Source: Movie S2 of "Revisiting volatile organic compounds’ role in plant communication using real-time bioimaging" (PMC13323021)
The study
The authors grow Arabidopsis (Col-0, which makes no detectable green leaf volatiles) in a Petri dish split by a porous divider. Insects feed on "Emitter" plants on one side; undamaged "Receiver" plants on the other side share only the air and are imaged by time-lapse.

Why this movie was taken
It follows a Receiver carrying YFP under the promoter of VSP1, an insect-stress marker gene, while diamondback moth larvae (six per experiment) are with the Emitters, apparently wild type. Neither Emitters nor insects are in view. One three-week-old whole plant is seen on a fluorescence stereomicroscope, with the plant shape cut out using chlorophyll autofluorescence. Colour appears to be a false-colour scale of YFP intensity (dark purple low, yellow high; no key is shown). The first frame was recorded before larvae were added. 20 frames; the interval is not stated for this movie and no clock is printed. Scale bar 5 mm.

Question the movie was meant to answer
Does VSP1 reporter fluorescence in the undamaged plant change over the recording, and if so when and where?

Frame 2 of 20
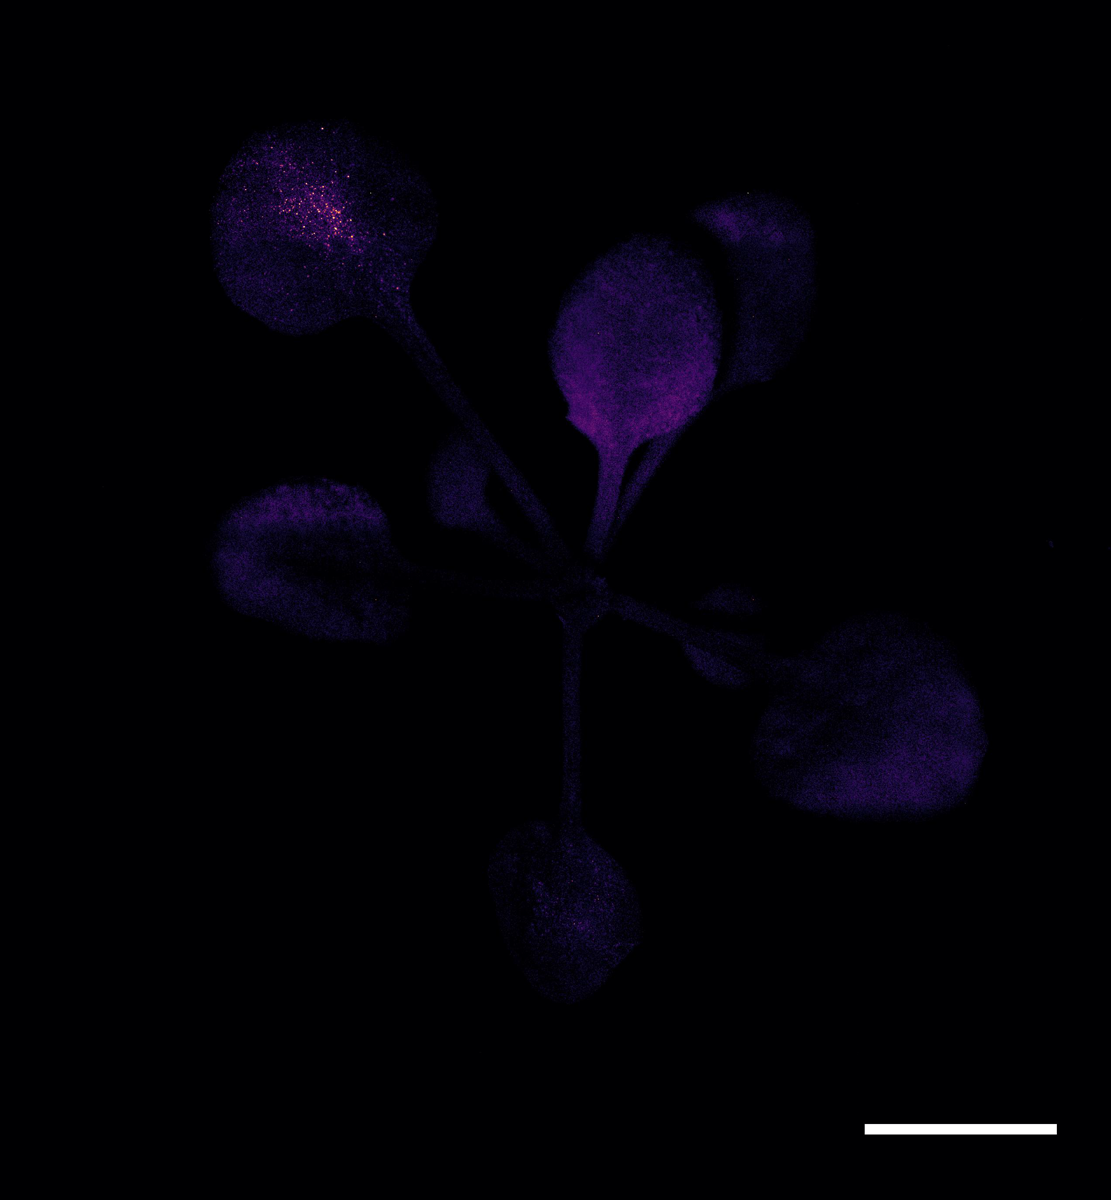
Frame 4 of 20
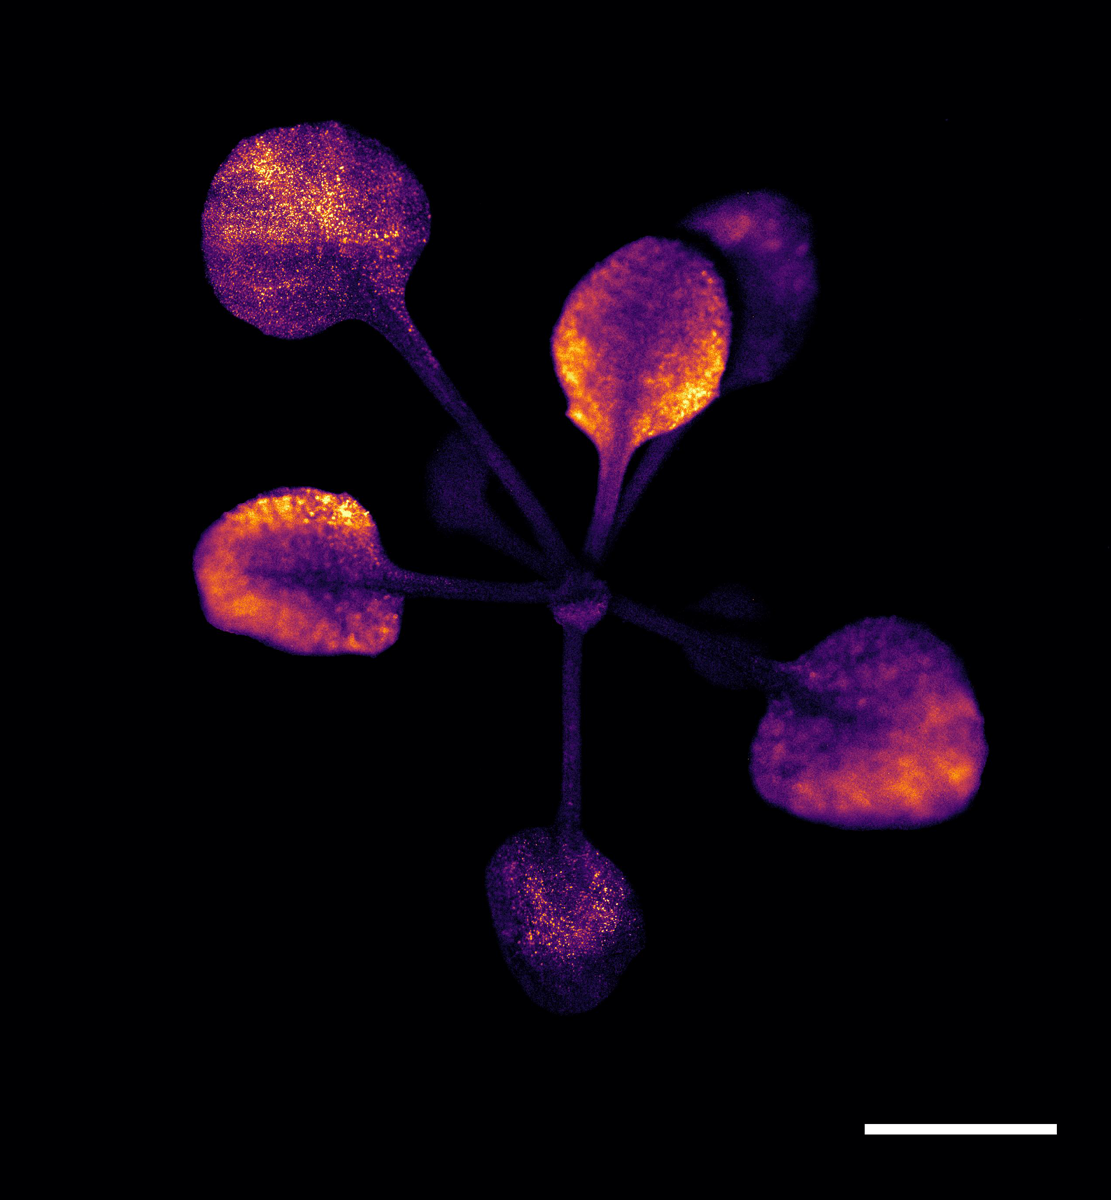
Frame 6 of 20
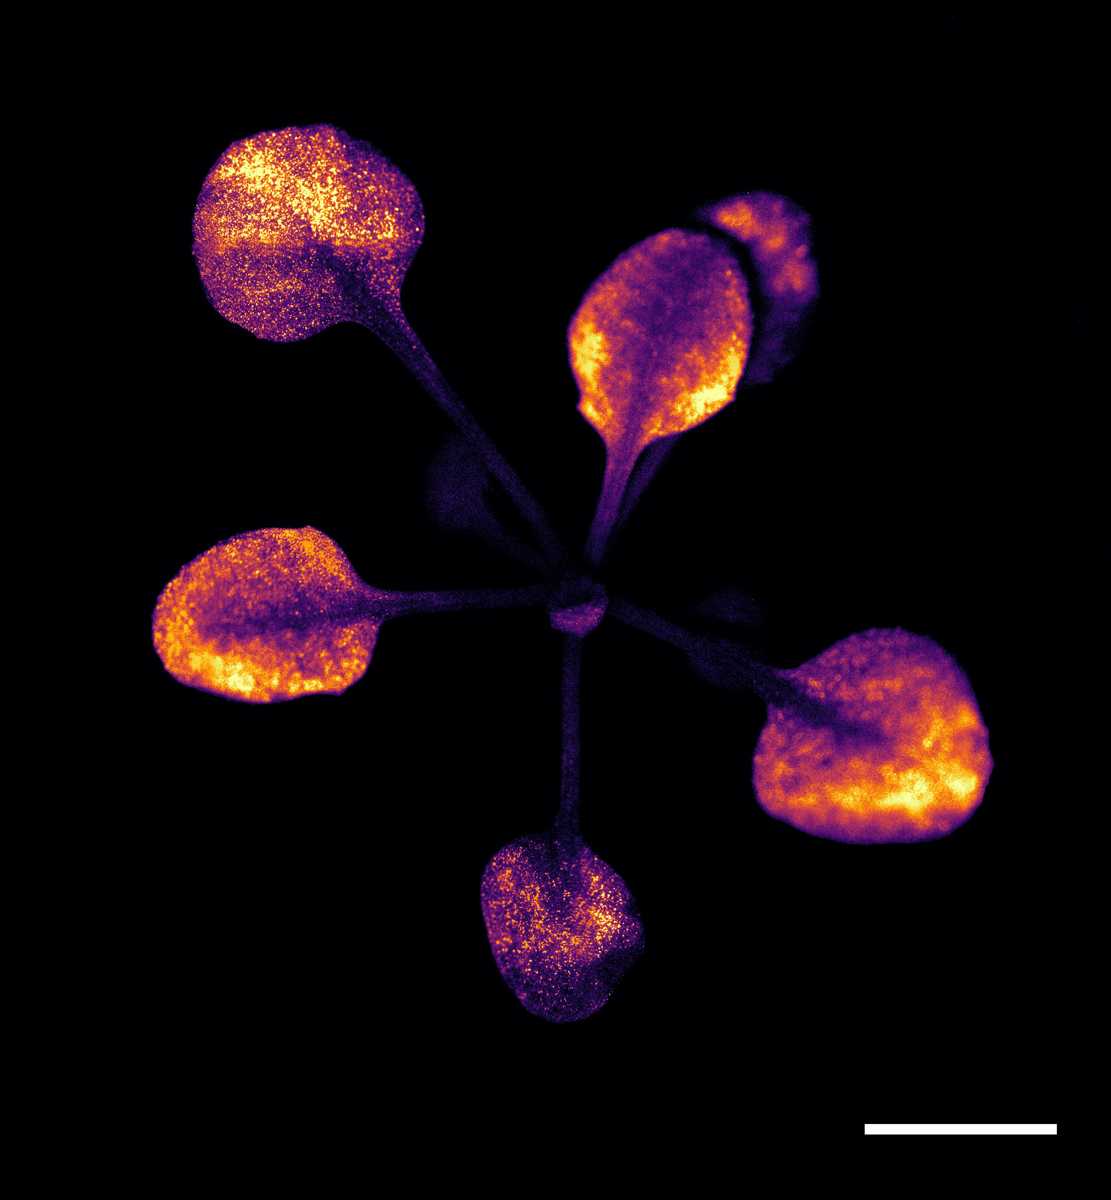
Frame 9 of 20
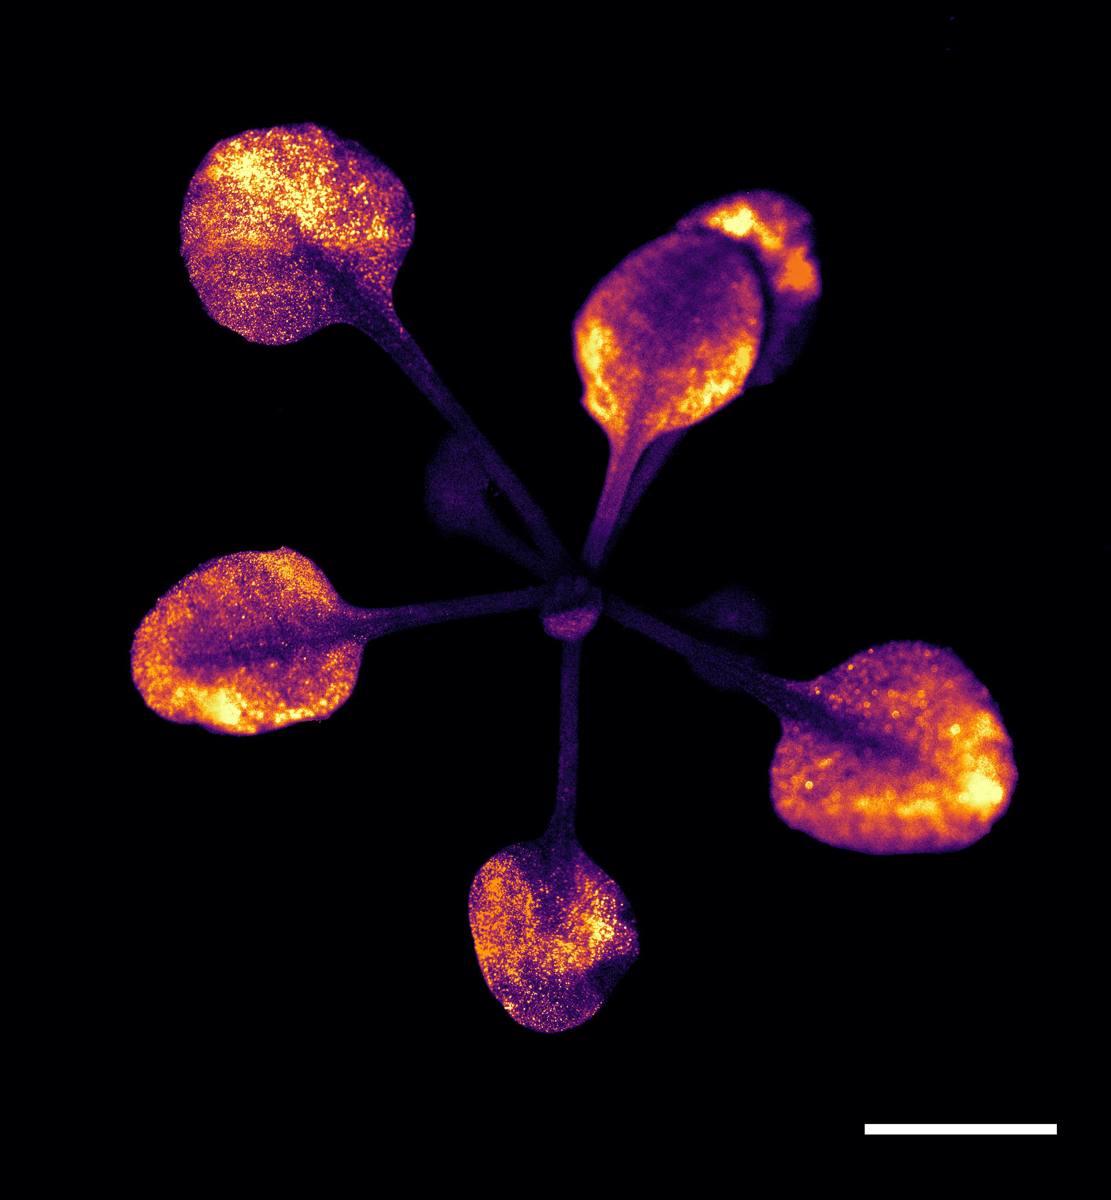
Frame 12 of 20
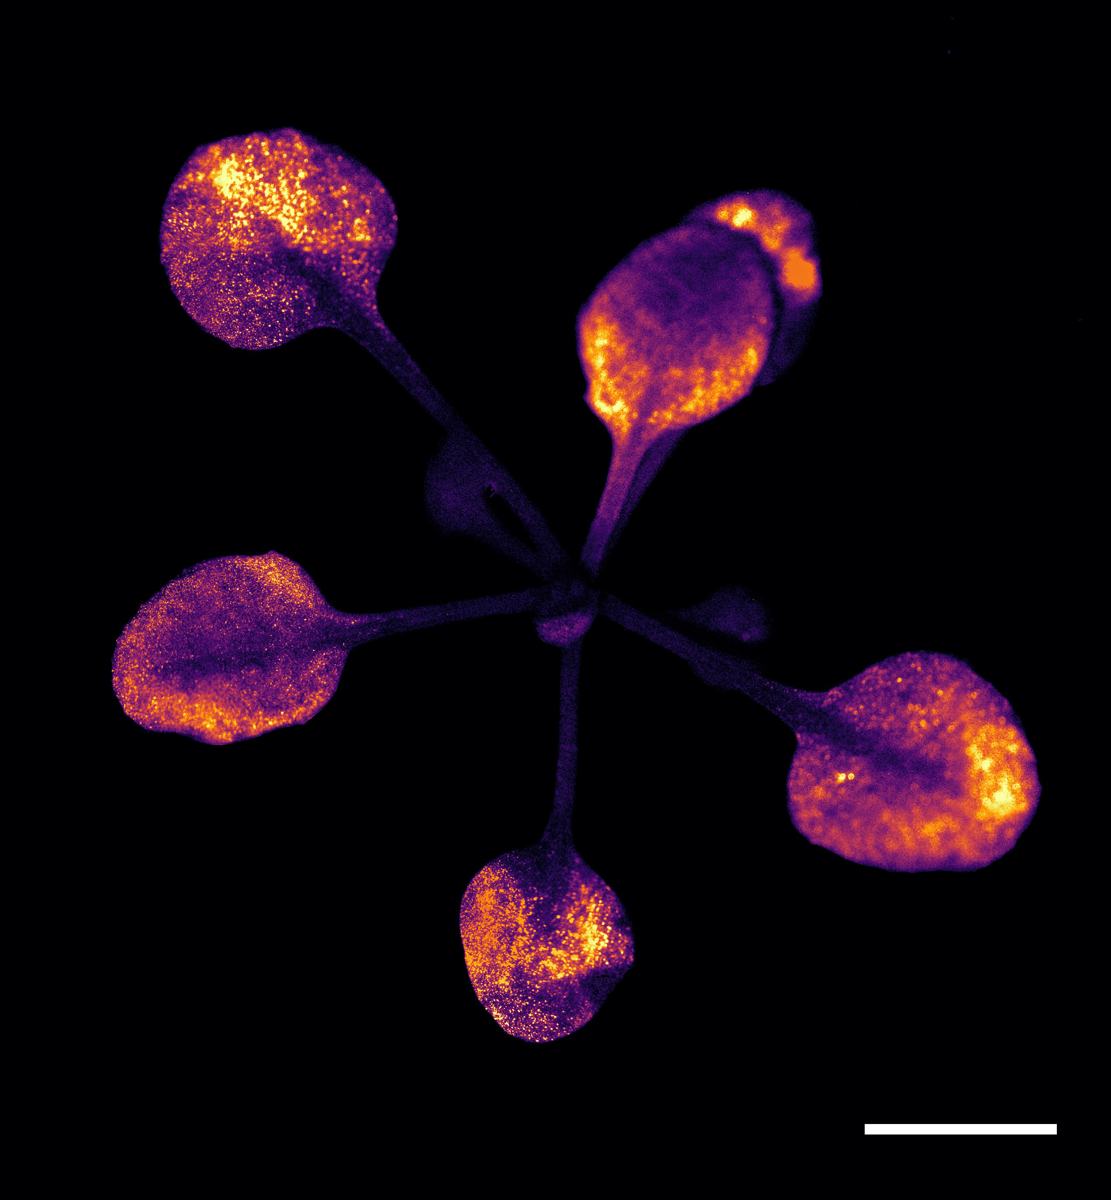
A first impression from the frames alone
Undamaged plant mounts a large, self-terminating VSP1 response with each leaf on its own clock. Seen: the oval leaf rises first (frame 2), the two broad side leaves follow (frames 3-4), and the large speckled, partly hidden and smaller speckled leaves follow later. The broad maximum is at frames 7-9, and most blades then fade without reaching baseline. Known: the JA pathway induces its own JAZ repressors and hormone catabolism, so a transient is possible under a steady cue. Inference: fading reporter means synthesis has dropped below loss. That could be adaptation or a weakening cue, and leaves seem to differ in threshold or exposure.

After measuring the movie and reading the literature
Leaves of one plant respond at different times
In an undamaged Arabidopsis sharing air with caterpillar-eaten neighbours, a defence-gene reporter rises and then fades in most leaves, as the paper already plots for whole plants; here one of six leaves rises clearly early and one rises late and does not fade, and the cause of that difference is untested.

The tests that would settle why these leaves differ - a constitutive YFP line, an equally long larva-free movie, numbered leaves and a known dish orientation - are not available, so what follows is seen timing with an untested cause.

An undamaged Arabidopsis beside caterpillar-infested neighbours switches on a VSP1 reporter and then loses much of it. That pulse is already published: Fig 1c shows the whole-plant signal peaking at 2-3 h and falling by 8 h, and Supplementary Fig 3 repeats it. Matching Fig 1d to the movie suggests about 30 min per frame, so the frame 7-9 maximum here is the published peak. Still controls without insects or with glr3.3glr3.6 Emitters stay dark to 3 h.

What the paper does not analyse is the difference between leaves. One of six, the oval leaf, doubles by frame 2 and half-rises at 2.95; left, upper-left and right follow closely at 3.4-3.9; one, the bottom leaf, half-rises at 5.3 and still holds 90% of its rise at the end. Four of six leaves lose more than half their rise and none returns to baseline. Saturation is small, and a single lamp change cannot leave one leaf flat while another falls 62%. The first reader's version needs trimming: the upper-left leaf is not late, the hidden leaf is increasingly covered, three leaves are nearly together, and the apparent 7-12 fold rise is stretched by the display.

Both other VSP1 movies show rise, partial fall and some stagger, but less: 0.8 frame in Video1, and in Video3 four of six leaves within 0.2 frame. Patch medians suggest that late leaves keep more signal (rho 0.80-0.90), but this is partly built in by the finite recording, omits the main movie's hidden leaf, which is late and fades (including it gives about 0.4-0.5), and may be inflated by clipping in Video1. Petiole length points to leaf age without reaching significance.

My reading is that leaves differ in competence, exposure or reporter turnover during one plant-wide transient; bending and focus remain real rivals. Age-dependent jasmonate responsiveness (PMC5233801) and leaf-by-leaf jasmonates after wounding (PMC6218591) are known, so only the per-leaf timing under volatiles is left as new.

Self-termination is not shown. Emitter leaf area is still being lost during the published fall, but volatile levels were not followed and repeated 5 s exposures may bleach YFP. With ventilation the signal peaks later and falls little by 6 h, compatible with changing cue or adaptation.

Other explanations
1. Photobleaching (Methods: 5 s YFP exposure and 300 ms white light). For: most leaves fade. Against: the bottom leaf keeps its signal in the same time-lapse. About 35% that it contributes materially to the fall; under 10% as sole cause.
2. Leaf tilt, focus, overlap or tile shading. For: leaves move and unfold, the upper-left leaf carries a horizontal seam, the bottom leaf is curled and internally uneven, and tiles are shading-corrected. Against: three intensity measures keep the earliest and latest leaf. About 25% as main cause of the leaf differences; likely dominant for the hidden leaf and Video3's upper-left leaf.
3. Unequal volatile exposure across the dish: divider direction unknown, not testable. About 20%.
4. Leaf-specific turnover or growth dilution. For: late leaves tend to retain more, weakly. Against: the hidden leaf is late and fades; for the left leaf integrated signal falls as far as the mean (0.34 against 0.30), so growth alone does not explain its fade. About 20%.
5. Response unrelated to insects. Against: still controls and Fig 1h, i stay low. For: doubling of one leaf within one frame, about 30 min, is fast for a transcriptional reporter. About 5%.
Rivals overlap and 3-4 are partly inside the best reading, so figures do not sum to one.

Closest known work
Nearest: PMC13323021 (source, opened): the whole-plant transient is already plotted. What is left as new is only the per-leaf timing within a rosette.
PMC5233801 (passages read): jasmonate response, including VSP2 transcripts, declines with plant age through SPL9/JAZ3, with leaf pairs 1-2, 3-4, 5-6 compared. Same idea of age-dependent competence; MeJA, not volatile timing.
PMC6218591 (passages read): jasmonates in individual rosette leaves 1 h after wounding leaf 8. Same leaf-by-leaf logic; wounding, single time.
PMC6897264 (passages read): OPR3 promoter YFP rises by 2 h after MeJA and stays raised at 3 and 24 h; leaf age significant at one MeJA dose only. It differs in showing no decline, with another promoter and a peroxisome-targeted YFP.
PMC3338473 (passages read): Arabidopsis exposed to lima bean volatiles, transcripts at 24 and 48 h.
PMC10582025 (passages read): GLV-induced calcium and JA-related transcripts in leaf 1.
PMC10942584 (abstract opening and one passage): maize receivers' timed volatile response on the second day.
PMC13732224 (abstract opening only): intact maize neighbours emit before attacked plants.

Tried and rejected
Saturation as cause of the bottom-leaf plateau: rejected, at most 0.4% of its pixels at the ceiling. Not measured for Video1, where clipping is possible. One global lamp or display change: rejected as sole cause. Mask choice: three measures keep first and last leaves. Petiole length as age proxy: same sign three times, never significant. 'Late leaves retain more' as a rule: weakened, because the main movie's hidden leaf is late and fades. First segmentation clipped the left leaf; redone. Video3 upper-left leaf's lateness: rejected as evidence (integrated half-rise 5.87 against 8.06; leaf folding). Shared drop at Video3 frame 9 in five of six leaves: probably technical. Searches for leaf-by-leaf volatile reporter timing found none, limited to open titles and abstracts.

